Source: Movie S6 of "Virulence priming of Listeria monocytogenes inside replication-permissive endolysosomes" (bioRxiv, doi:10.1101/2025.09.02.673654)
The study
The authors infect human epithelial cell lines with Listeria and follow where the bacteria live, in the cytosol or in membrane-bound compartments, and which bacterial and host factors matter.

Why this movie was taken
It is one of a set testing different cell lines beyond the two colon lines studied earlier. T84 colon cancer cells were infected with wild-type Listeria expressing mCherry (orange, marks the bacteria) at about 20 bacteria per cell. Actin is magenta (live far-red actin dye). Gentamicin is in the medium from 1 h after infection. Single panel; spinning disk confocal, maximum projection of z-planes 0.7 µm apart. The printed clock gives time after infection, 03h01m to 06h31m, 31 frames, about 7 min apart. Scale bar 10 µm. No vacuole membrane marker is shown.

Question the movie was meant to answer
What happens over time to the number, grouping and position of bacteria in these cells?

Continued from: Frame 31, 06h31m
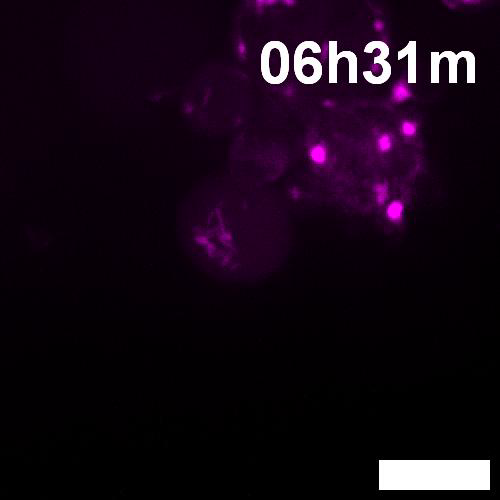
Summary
Listeria in these T84 cells followed two patterns: cohesive, actin-free packets, and single rods, some with host actin. From 03h01m, a curved central cluster became a rounded packet, growing from about 2.2 to 3.4 µm in mean diameter by 04h11m, as bacteria multiplying in a vacuole would. From about 03h50m, a few rods elsewhere carried local actin, probably through ActA recruiting Arp2/3 in the cytosol. At 04h32m the central packet opened within seven minutes into about ten or more splayed rods with no change in total mCherry, most likely by vacuole rupture. They spread over about 8 µm by 04h39m and gained actin sleeves by 04h46m; they could not be followed after that. A second packet stayed compact and actin-free until at least 04h46m, then dimmed. No propulsion by comet tails was shown. Drift and depth changes then removed most bacteria. A few rods returned between 05h28m and 05h49m, one overlapping actin from 05h42m; none were visible from 06h03m to 06h31m. The host actin changes mostly fit new sections through domed cells.

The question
The movie answers partly. Grouping is clearest: one packet stayed together for over 80 minutes, then opened (04h25m to 04h32m), separated (04h39m) and acquired actin (04h46m), while another stayed compact. This strongly suggests, without a membrane marker, that Listeria can persist and probably multiply in a vacuole before reaching the cytosol, as shown with vacuole and cytosol reporters in LoVo cells (PMC7580998). Number very probably rose: from 03h01m to 04h11m the packet's area rose almost threefold and its mCherry more than fourfold. That is too fast to be growth alone if doubling takes about 100 minutes, as in LoVo cells (PMC7580998), so focus or tilt contributed and no count or growth rate can be given. Position is clear only for the local dispersal; cell-to-cell spread is not shown. The disappearances at 05h14m and after 05h49m are not evidence of clearance.

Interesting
1. *Separation preceded strong actin recruitment.* The rods had spread to about 8 µm while actin on them was only about twice the packet's level, and sleeves came one frame later. In the study's HCT-116 movie, freed rods scatter across the cell within one seven-minute step, mostly without coats. Release of crowded rods might spread them before ActA acts. Fairly confident in the order, low confidence in the cause. Test: faster imaging of wild-type and ΔactA bacteria with galectin-3 or a vacuole membrane marker.

2. *The packet filled faster than it widened.* Between 03h29m and 03h50m its mCherry nearly doubled while its outline grew by about a tenth, although focus explains part of this. A limiting membrane may crowd dividing bacteria until mechanical stress helps to break it; in LoVo cells listeriolysin O level had only a minor effect on vacuole lifetime (PMC7580998). Low confidence, because cluster depth was not measured. Test: measure 3D packet volume and bacterial number up to rupture, comparing wild-type and ΔplcA/ΔplcB strains.

3. *Release was not synchronous.* One packet opened as another compacted, while single rods already had actin. Vacuoles may differ in age, bacterial number or membrane repair; acidity is a weaker candidate, since such vacuoles were neutral in LoVo cells (PMC7580998). Fairly sure of the difference, unsure of the cause. Test: track many vacuoles with membrane-damage reporters, and deplete ESCRT repair proteins.

